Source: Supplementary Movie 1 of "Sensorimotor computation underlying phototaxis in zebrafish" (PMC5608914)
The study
The authors combine behavioural assays, brain imaging, optogenetic stimulation and circuit modelling in zebrafish larvae to study how a larva orients with respect to a light source.

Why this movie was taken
It belongs to the basic description of spontaneous behaviour. A larva is partially restrained in agarose with its eyes and tail free to move, under whole-field illumination. It is a single greyscale view, with the head and the two dark eyes at the right and the tail extending to the left. Two running traces are drawn over the image. Blue (left axis, -0.1 to 0.1) is the tail deflection, a measure of instantaneous tail bending. Red-orange (right axis, -25 to 25 degrees) is the gaze angle, the mean orientation of both eyes. No fluorescent marker is described for this movie. No clock or scale bar is visible in the frames supplied; the frame interval, genotype and which sign means left or right are not stated.

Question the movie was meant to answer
How do the eyes and the tail move spontaneously over time, and is there any relation between the two, in timing or direction?

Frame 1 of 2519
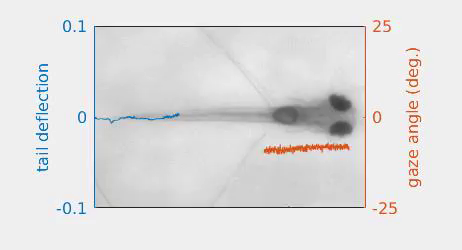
The larva is at rest between movements, holding its tail nearly straight while both eyes stay turned to one side. Its two motor systems can be read together because agarose restrains the body but leaves eyes and tail free. The pigmented eyes flank the brain, and the dark oval further back is the swim bladder, where the trunk narrows into the tail.

In other work on larval zebrafish, abducens and oculomotor neurons drive the extraocular muscles in paired saccades, and a slightly leaky hindbrain integrator holds gaze between them [PMC3937552]. Reticulospinal neurons recruit spinal circuits that bend the tail in brief swim bouts. A hindbrain oscillator with mutually inhibiting left and right halves has been linked to both gaze and turning direction [PMC6989119]. The experiment asks whether spontaneous eye and tail movements share timing or direction, as a common command would predict.

Here the tail shows no bout-like oscillation, but its trace has begun a slow, finely rippled rise to about +0.004, while gaze sits at about -9 to -8 degrees. Weak spinal drive may already be building, on the side opposite to gaze. The eyes are not mirror images: one is angled to the body axis, the other nearly parallel, as expected for a shared sideways deviation. Gaze creeps slightly toward centre, possibly through a leaky integrator; the fine jitter is probably tracking noise. No saccade or bout is visible yet, so coupling cannot be judged.

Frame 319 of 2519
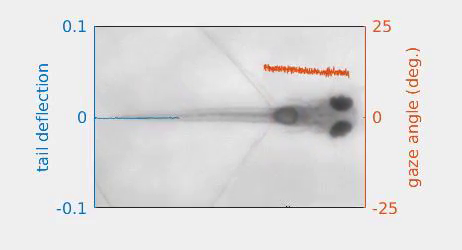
The larva makes one conjugate saccade, and the tail bends toward the same sign a few frames after the eyes start. Gaze jumps from about -8 to +18 degrees, and the eyes swap roles: the one that was angled now lies nearly parallel to the body, and the other is angled. The tail rises to roughly 0.03 in a one-sided flexion that decays smoothly without alternating beats, so it looks more like a turn than a swim bout.

Before this the tail was not silent. Its finely rippled rise reached about +0.01, then dropped back to zero some ten frames before the saccade, all while gaze was still negative. This weak flexion therefore opposed the held gaze and matched the coming one. It may be an early sign of a hindbrain state about to switch; in other work some hindbrain neurons ramp up before a saccade to one side [PMC8260785]. It could equally be tail activity unrelated to gaze.

Gaze relaxes quickly to about 15 degrees, probably because burst and holding commands are imperfectly matched or the eye muscles relax elastically. It then drifts slowly to about 12, again toward centre, which supports a leaky integrator. The tail meanwhile stays straight, so the eye command is held while the tail command is transient. One coincidence suggests, but cannot prove, a shared hindbrain command.

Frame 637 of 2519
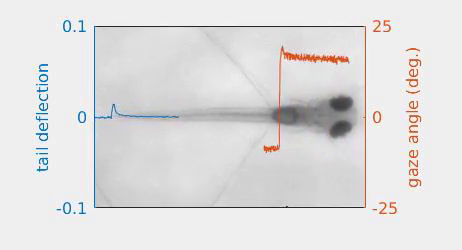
The larva makes two more conjugate saccades, and only the second is accompanied by a tail movement, so an eye command need not recruit the tail. First gaze flips from about +12 to -15 degrees while the tail stays straight. After roughly 230 frames it flips back, from about -8 to +19, and the tail flexes briefly toward positive (about 0.015) within a few frames. The eyes swap angled and parallel positions each time.

Between these saccades the tail makes a weak, finely rippled negative flexion of about -0.007 with no gaze shift, in the sign gaze already holds. Both tail events here thus fit a direction bias set by gaze state, with looser coupling in timing. The weak positive flexion before the first saccade, during negative gaze, did not fit, so the bias is not strict. Probably a shared hindbrain signal biases both outputs, while spinal recruitment has its own threshold; the sample is still small.

After the negative saccade gaze falls back to about -11, then creeps toward centre; the positive one settles near 16. Drift toward centre from both sides strengthens the leaky-integrator reading over a one-way bias.

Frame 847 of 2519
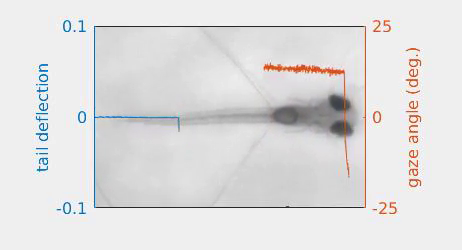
The larva holds gaze to the positive side for about 200 frames, then reverses it in one conjugate saccade, and the tail begins to bend with it. During the hold, gaze drifts from about +16 to +12.5 degrees while the tail stays straight, again fitting a leaky integrator and a gaze command that need not drive spinal motor circuits.

Gaze then plunges to about -16, steeply at first and more slowly at the end, and the eyes exchange angled and parallel positions. The tail trace drops to about -0.015 just as the frame ends. This is the first visible saccade to negative gaze with a tail bend, so the direction match at saccades now holds for both signs. The tail starts a few samples after the eyes, as it also did at the previous positive saccade. That order suggests a hindbrain state switch that reaches the eye muscles first and the spinal circuits slightly later, though a common trigger with different delays would look the same. Whether this bend decays or oscillates is not yet visible.

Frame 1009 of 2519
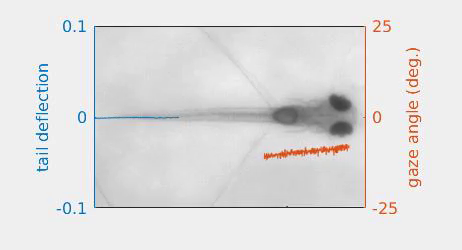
The larva completes one turn-like tail flexion and then settles into a hold, keeping gaze to the negative side while the tail stays quiet. The tail bend peaks at about -0.03 roughly as gaze reaches its -16 degree extreme, several frames after the eyes start. It recovers quickly and then slowly to zero, never crossing to the other side. That settles the earlier question: the bend decays rather than oscillating, although smoothing of the trace could hide fast beats. Probably a brief one-sided drive to spinal motor circuits ends, and muscle and body elasticity straighten the tail.

The eyes fall back to about -13 degrees, creep quickly to -10.5, then more slowly to -8, with no further saccade. This decelerating drift suggests position-holding with more than one time constant, from the integrator, the eye muscles or both. Gaze has approached -8 in the negative holds but stayed near 12 in the positive ones, perhaps because the larva's resting gaze, or the measured zero, is offset.

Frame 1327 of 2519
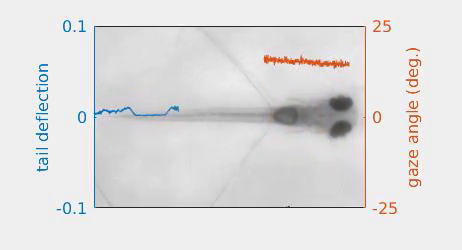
The larva reverses gaze again, and its tail flexes toward the same side, repeating the eye-then-tail sequence. Gaze in the negative hold has almost stopped drifting, near -7.5 degrees, when the eyes jump to about +21 and exchange angled and parallel positions. Tail bending begins about five frames later, as gaze nears its peak, reaches about 0.03 and decays one-sidedly. This repeated lag fits one hindbrain switch driving both outputs with different delays, though separate triggers are not excluded.

Gaze falls to about 17 and then drifts slowly to 15, as expected from imperfect position-holding. The tail does not stay silent: it makes small, slow positive flexions of up to 0.01, returns near zero, then flexes again, all without a saccade. A slight negative flexion came earlier, during the negative hold. The hindbrain gaze state therefore probably biases weak spinal drive between saccades too, although these deflections are small and passive posture shifts could contribute.

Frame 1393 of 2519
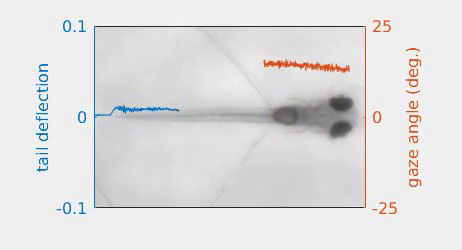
The larva keeps its tail weakly flexed to the positive side while its eyes hold gaze on that same side, so tail output here outlasts a brief twitch. The flexion that had just begun stays near 0.008 to 0.01 for roughly 70 frames and only starts to ease toward zero at the end. No saccade triggers or interrupts it, which adds to the evidence that gaze state biases tail direction without dictating its timing.

A fast ripple rides on the early part of the flexion and fades, whereas the straight tail just before gave an almost flat trace. Low-amplitude rhythmic spinal activity, or trembling of tonically active muscle, could produce it; tracking error in a slightly bent tail could too, since the tail itself looks almost straight. The ripple is too small to call a swim bout.

Gaze slips from about 15 to 13 degrees at a nearly steady rate, the expected leak in eye-position holding, with no visible change linked to the tail.

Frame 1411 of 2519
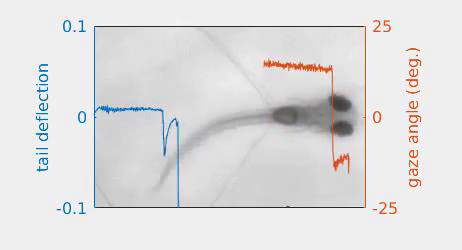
The larva reverses gaze to the negative side, then bends its tail twice toward that side, the second time far more strongly than at any earlier saccade. Gaze jumps from about +13 to -15 degrees, ending the weak positive tail flexion, and the tail reaches about -0.04 almost simultaneously. The eye-before-tail delay inferred earlier is barely detectable here, so it is not fixed; a shared hindbrain switch with variable spinal recruitment would fit.

The first bend relaxes smoothly to near zero while gaze recovers to about -10 degrees. The tail then curves along most of its length toward the flank the eyes face, and its deflection exceeds -0.1. This probably reflects strong recruitment of axial muscle on one side, with the held gaze state biasing direction. Gaze dips again to about -15 without reversing, while the head stays in place and one eye turns a few degrees further. A small same-direction eye command is therefore more likely than a sideways swing of the head, although a slight roll of the body would look similar. The strong bend could begin a swim bout or be a large turn-like flexion; no alternating beat is visible yet.

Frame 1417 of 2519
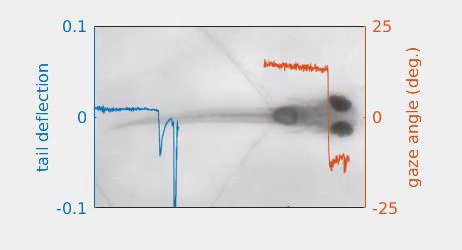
The larva ends the strong negative bend almost at once and brings its tail nearly straight, while gaze stays in its negative state. The deflection returns from beyond -0.1 to just below zero within a few frames, then dips slightly negative again, leaving the distal tail gently curved. The preceding, weaker flexion took roughly 15 frames or more to relax. So fast a return suggests that muscle on the opposite side actively pulled the tail back, as in a vigorous turn-like beat, although elastic recoil from a larger bend could contribute. The tail does not visibly cross to the positive side, so this is not yet an alternating swim bout; beats faster than the sampling could be missed.

Gaze dips to about -15 degrees with the bend and then recovers to around -11 or -12. The head does not swing measurably, so the eyes themselves probably twitched with the tail, perhaps through a brief command issued with the spinal drive; a small body roll remains possible. The new position is not held, unlike after a full saccade. Direction bias again follows gaze, with highly variable bend strength.

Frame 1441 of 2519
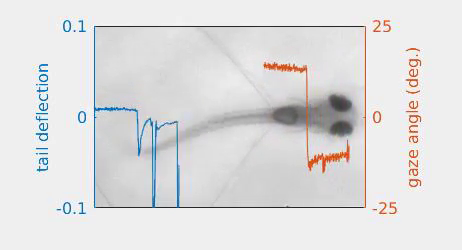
The larva recruits its trunk and tail muscle strongly toward the negative side a second time, again with no saccade to trigger it. First the slight residual flexion eases from about -0.013 to -0.006, as expected if drive has ended and the body straightens passively. The tail then plunges beyond -0.1 within about four frames, and the trace is already back near -0.05, with the tail still curved along its length.

The roughly 25 quiet frames between the two strong bends make them separate events rather than beats of one swim bout. Both share the sign of held gaze, which supports a persistent hindbrain direction bias, with another process probably setting when spinal circuits fire.

Gaze creeps from about -12 to -10.5 degrees, then flicks briefly to about -7 with the bend. The earlier strong bend came with a dip the opposite way, so a fixed eye command coupled to these bends is less likely. The head again stays in place while one eye turns by several degrees, so the flick belongs mainly to the eyes; a variable eye twitch, or a slight roll of the body, would fit.

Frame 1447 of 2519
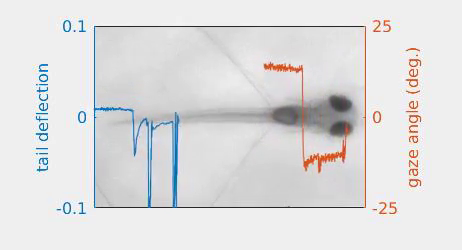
The larva turns the second strong bend into a brief repeated movement: its tail returns to the midline, whips again to the negative side, and is nearly straight within about six frames. Both excursions exceed -0.1, but the return between them reaches only about +0.005. This is the closest yet to rhythmic swimming, but it is strongly lopsided. Probably the spinal rhythm generator is briefly engaged while descending turning drive weights one side, with opposing muscle and elastic recoil restoring the midline. A faster, more symmetrical beat that was undersampled remains possible.

After its brief flick to -7 degrees, gaze falls back near -11 and then rises to about -2, and the eyes now look more evenly angled. The head does not rotate measurably in the agarose, so this is a real turn of the eyes in the head and could be the start of a saccade toward positive gaze. Gaze has not crossed zero, so the strong beats still match the held negative state; whether that state is ending is unclear.

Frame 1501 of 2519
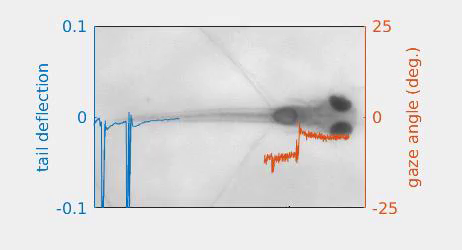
The larva ends its strong tail movement and returns to rest, but its eyes do not go back to their earlier position. Gaze peaks near -2 degrees, falls quickly to about -4, then slides to about -5 and levels off, compared with -11 before the bout. The suspected reversal to positive gaze was therefore not completed. Both eyes keep their new angle while head and swim bladder stay where they were, so the step is in the eyes and not a head shift. It suggests that the eye-position integrator was partly reset during the bout, perhaps by a small eye command issued with the swim drive.

The slow drift now runs away from zero. That weakens a simple leak toward zero and fits relaxation toward a resting gaze offset to the negative side, as suspected earlier.

The tail dips to about -0.01, then straightens smoothly over roughly 50 frames to just below zero without further beats. Spinal drive has probably ended, leaving residual muscle tone and elasticity to relax, still on the side of held gaze.

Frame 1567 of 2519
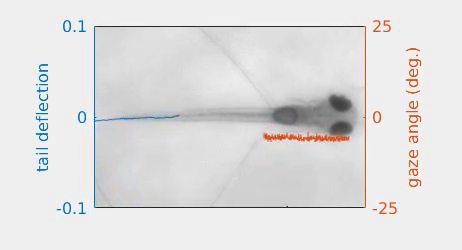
The larva stays at rest after its strong beats: no saccade or bout occurs, and both eyes keep almost the same negative gaze for about 65 frames. Gaze stays near -5.5 degrees, so the step from -11 has lasted and the slide away from zero has all but stopped. The head is still where it was before the beats, so a persistent change in the eye-position command explains this best. Earlier negative holds slowed near -8, so the larva's resting gaze may be only loosely defined, or the integrator may hold several nearby positions stably.

The tail completes its slow straightening to zero, as expected from fading muscle tone and elasticity. In the last few frames it edges to about +0.002, opposite in sign to gaze. That is too small to count as a flexion against the direction bias, but it could be the start of one, or a hint that the hindbrain state is about to switch.

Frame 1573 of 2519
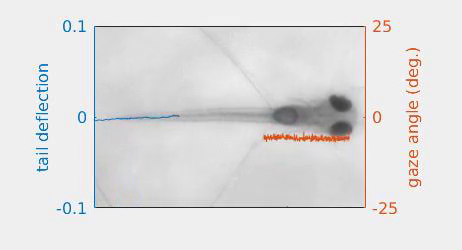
The larva does not visibly change over these six frames: it holds its eyes near -5.5 degrees and keeps its tail straight, with no saccade or flexion. The slight positive edge in the tail trace has not grown and stays at about +0.001 to +0.002, whereas earlier flexions developed within a few frames. It is therefore more likely a small settling of the relaxed tail, or tracking error, than the start of a movement against the direction bias.

The steady gaze shows that the oculomotor system is still holding the eye position reached after the strong beats, while spinal drive remains too weak to bend the tail. So short an interval cannot show whether the hindbrain state is about to switch.

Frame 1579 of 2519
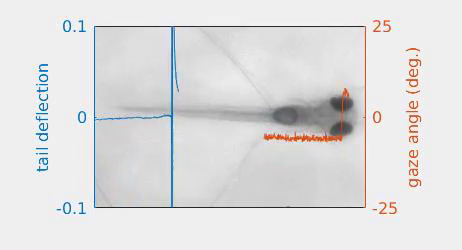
The larva breaks its rest with a vigorous two-sided tail movement and reverses gaze to the positive side almost simultaneously. The tail trace now exceeds both -0.1 and +0.1, the first clear crossing to both sides in strong beats. This looks like a brief swim bout, probably with left and right spinal circuits alternately recruited, rather than a one-sided flexion. The beats are too fast to count or to show which side led, and whether eyes or tail moved first is unresolved.

Gaze jumps from about -5.5 to +8 degrees, then eases to about +6.5, a smaller saccade than earlier reversals, leaving both eyes more nearly parallel to the body. The head turns by less than about half a degree, so the eyes themselves made this shift. The tail, still curved positive after the beats, relaxes to about +0.03, matching the new gaze. A shared hindbrain switch could trigger both outputs and bias this final bend, although strong swim drive alone might also disturb gaze. The tiny positive tail edge beforehand could still have been a precursor, but this one reversal cannot show it.

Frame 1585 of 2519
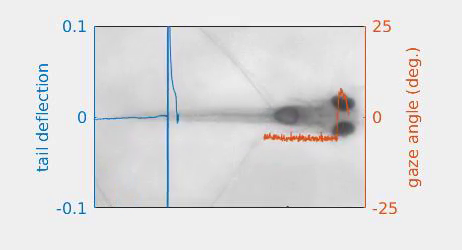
The larva straightens its tail after the two-sided beats, and its gaze falls most of the way back toward centre instead of being held on the positive side. The tail relaxes from about +0.03 to +0.02, then drops abruptly to about -0.005 and hooks back to near zero. A smooth elastic return would slow as it neared the midline, so this late acceleration suggests a brief contraction of muscle on the opposite side. The distal tail also looks blurred and faint, so weak movement may be continuing.

Gaze slides from about +6.5 to +1 degrees within six frames, far faster than the earlier drift during holds. My earlier reading of a reversal to positive gaze was therefore too firm: if it was a saccade, the integrator has not held the new position. Eyes and swim bladder shift slightly forward together, probably pushed by the tail, but the head does not turn, so this shift alone would not change gaze angle. The match between gaze and tail direction is correspondingly weaker for this bout.

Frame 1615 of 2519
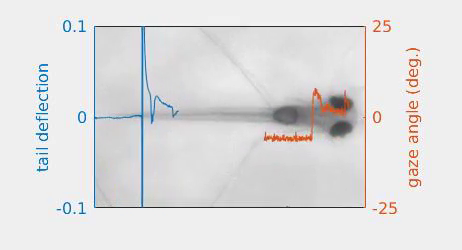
The larva's tail does not stay straight after the bout: it swings back to about +0.023 and relaxes slowly toward +0.01, so the earlier straightening was only a brief interruption. That rapid dip and rebound fits a late, weak opposing contraction superimposed on residual positive bending. Fading muscle tone and body elasticity probably explain the slow decay.

The eyes stop falling and settle near +2 to +3 degrees, drifting only slightly lower. The head slips back to its earlier place, yet a step of about 8 degrees from -5.5 remains. So the eyes themselves have moved, and a small saccade with an overshoot that the integrator did not hold is plausible again. Tail and gaze again share the positive sign, which modestly restores the direction match.

Near the end the tail jerks to almost zero and partly recovers to +0.007, while gaze flicks briefly to about +7 and falls back. Their near-simultaneity suggests a shared weak command; the head shifts by no more than a trace and does not turn. A new bout is not yet evident.

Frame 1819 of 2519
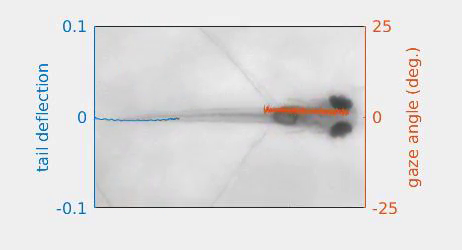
The larva settles into a long rest, with no saccade, bout or new flexion over about 200 frames, so the jerk at the end of the last interval did not lead to a swim bout. That jerk left gaze slightly higher: after the brief flick to +7 degrees, gaze settles near +3, compared with about +1.5 before. The head has not moved to a new position, so a small eye command accompanying the twitch is the likelier explanation.

Gaze then creeps to about +1.5, the usual slow leak. Earlier the eyes were nearly steady at -5.5; here they drift only slightly near zero. Several nearly stable positions, as an integrator can hold, now fit better than one fixed resting offset.

The tail eases smoothly from +0.007 through zero to about -0.003 and stays there, probably as muscle tone fades and the body recoils. Although opposite in sign to gaze, this slow offset is too small to contradict the direction bias. With gaze near centre, any bias may also be weak.

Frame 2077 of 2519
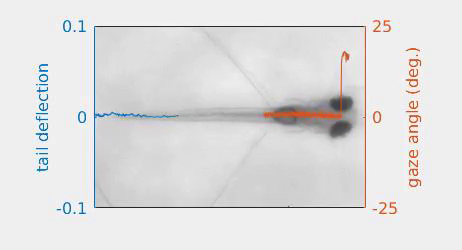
The larva ends its long rest with a conjugate saccade to positive gaze, and its tail stays straight. Gaze first leaks from about +1.5 to almost zero, then jumps to about +18 degrees and slips to about 16 to 17. One eye turns nearly parallel to the body while the other remains angled. The tail trace lies at zero beyond the roughly five-frame lag of earlier coupled bends, so saccades of either sign can occur without spinal recruitment, although a late flexion remains possible.

Earlier positive reversals covered about 26 to 28 degrees but peaked at a similar gaze. The eye command therefore probably specifies an eccentric position rather than a fixed step, as expected if a hindbrain oscillator switches between left and right states; mechanical limits on eye rotation could contribute.

Before the saccade the tail shows slight positive ripples, up to about +0.005, that fade. Weak muscle tone or tracking error could explain them; they are too small to test the direction bias.

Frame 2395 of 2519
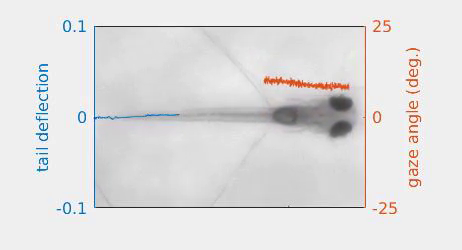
The larva holds its gaze on the positive side for about 300 frames after the saccade, while its eyes leak steadily back toward centre and its tail stays straight. The late flexion left open in the last note never came, so this is a clear case of the oculomotor system switching sides without recruiting spinal circuits. Gaze state may still bias tail direction, but this hold offers no tail movement to test it.

Gaze falls from about +16.5 to +8 degrees at a fairly even rate, slowing a little at the end, and the two eyes become more evenly angled, as expected if integrator activity to the extraocular muscles fades gradually. Earlier I suggested that positive holds stayed near 12 because of a resting offset; this longer hold passes well below 12, so those holds were probably just cut short by saccades.

The tail trace shows only faint ripples and a final slow rise to about +0.002, too small to count as a flexion.

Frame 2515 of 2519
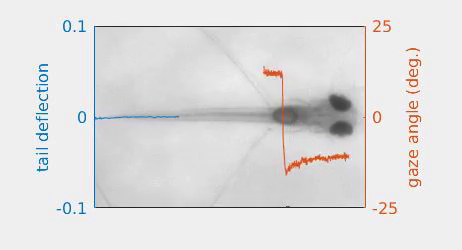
The larva ends its long positive hold with a conjugate saccade, and its tail flexes toward the new side. Gaze jumps from about +8 to -17 degrees, the eyes exchange angled and parallel positions, and the tail bends to about -0.02 a few frames later, then straightens without alternating beats. This restores the direction match and the eye-then-tail order, as a hindbrain switch with variable spinal recruitment would predict. Earlier negative reversals reached about the same gaze from +12 to +13, which supports an eccentric target rather than a fixed step.

Gaze recovers to about -13.5, steps to -12 with a tiny negative tail twitch, then creeps to -11. The step lasts and the head stays in place, so a small eye command sent with the twitch could explain it.

The final traces are not a continuation: they show a +12 to -15 degree reversal with a straight tail, resembling the uncoupled one seen early on. They are probably a cut or repeat, so I do not count a new event.

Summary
The larva alternates its gaze between two sides in sudden conjugate saccades, holds each position while it leaks slowly, and moves its tail only intermittently. In other work, a hindbrain oscillator sets the side of gaze and tail bouts [PMC6989119], a slightly leaky integrator holds eye position [PMC3937552], and reticulospinal neurons recruit spinal circuits. These neurons are not imaged here.

Gaze first reverses before frame 319, with a same-side tail flexion. Further reversals follow by frames 637 (two), 847, 1327 and 1411, all but one with same-sign tail bends that decay without alternating beats. While gaze stays negative, the tail makes much stronger negative bends at about frames 1411 and 1441–1447, after which gaze steps toward centre. Around frame 1579 a two-sided, bout-like movement coincides with an incomplete gaze shift. A long rest ends in a positive saccade with a straight tail by frame 2077, and a negative saccade with a tail bend comes before frame 2515. The final traces are probably a cut or repeat.

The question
The movie answers partly. The eyes move as rapid reversals separated by holds lasting up to about 350 frames; the tail makes brief, variable events.

Direction is clearly related: six of eight clear saccades came with a tail flexion of the new gaze sign (by frames 319, 637, 847–1009, 1327, 1411, 2515), and strong bends between saccades kept that sign (1411–1447). In the large bends the tail visibly curves toward the flank the eyes face. The match is not strict: a weak positive flexion of about 0.01 came during negative gaze, shortly before the first reversal. Timing is looser: two saccades had no flexion (by 637 and 2077), and many tail events had no saccade. When coupled, the tail followed the eyes by up to about six frames.

The two-sided bout (1579–1585) is ambiguous. One larva and few events cannot establish a shared command.

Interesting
First, gaze stepped from about -11 to -5 degrees across the strong beats (1441–1501) and stayed there (1567). The head turned by less than half a degree, so the eyes themselves moved, and swim drive may partly reset the integrator. Confidence is moderate that the step is ocular, low for the mechanism, because an incomplete saccade would look the same. Recording abducens and integrator activity with fictive swimming in paralysed larvae would separate these.

Second, positive saccades ended near +18 to +21 degrees from starts between -8 and 0 (319, 637, 1327, 2077). The command may encode an eccentric target rather than a fixed step. Confidence is moderate, as mechanical limits could also set the endpoint. Plotting amplitude against starting gaze in many larvae, with abducens recording, would test this.

Third, tail bends varied from about 0.015 to beyond 0.1 at similar gaze. Direction and vigour may have separate controls, as a behavioural model of larval swimming also assumes [PMC6989119]. Confidence is moderate for the variation, low for the mechanism. Calcium imaging of hindbrain oscillator and reticulospinal neurons, with optogenetic perturbation, could separate them.

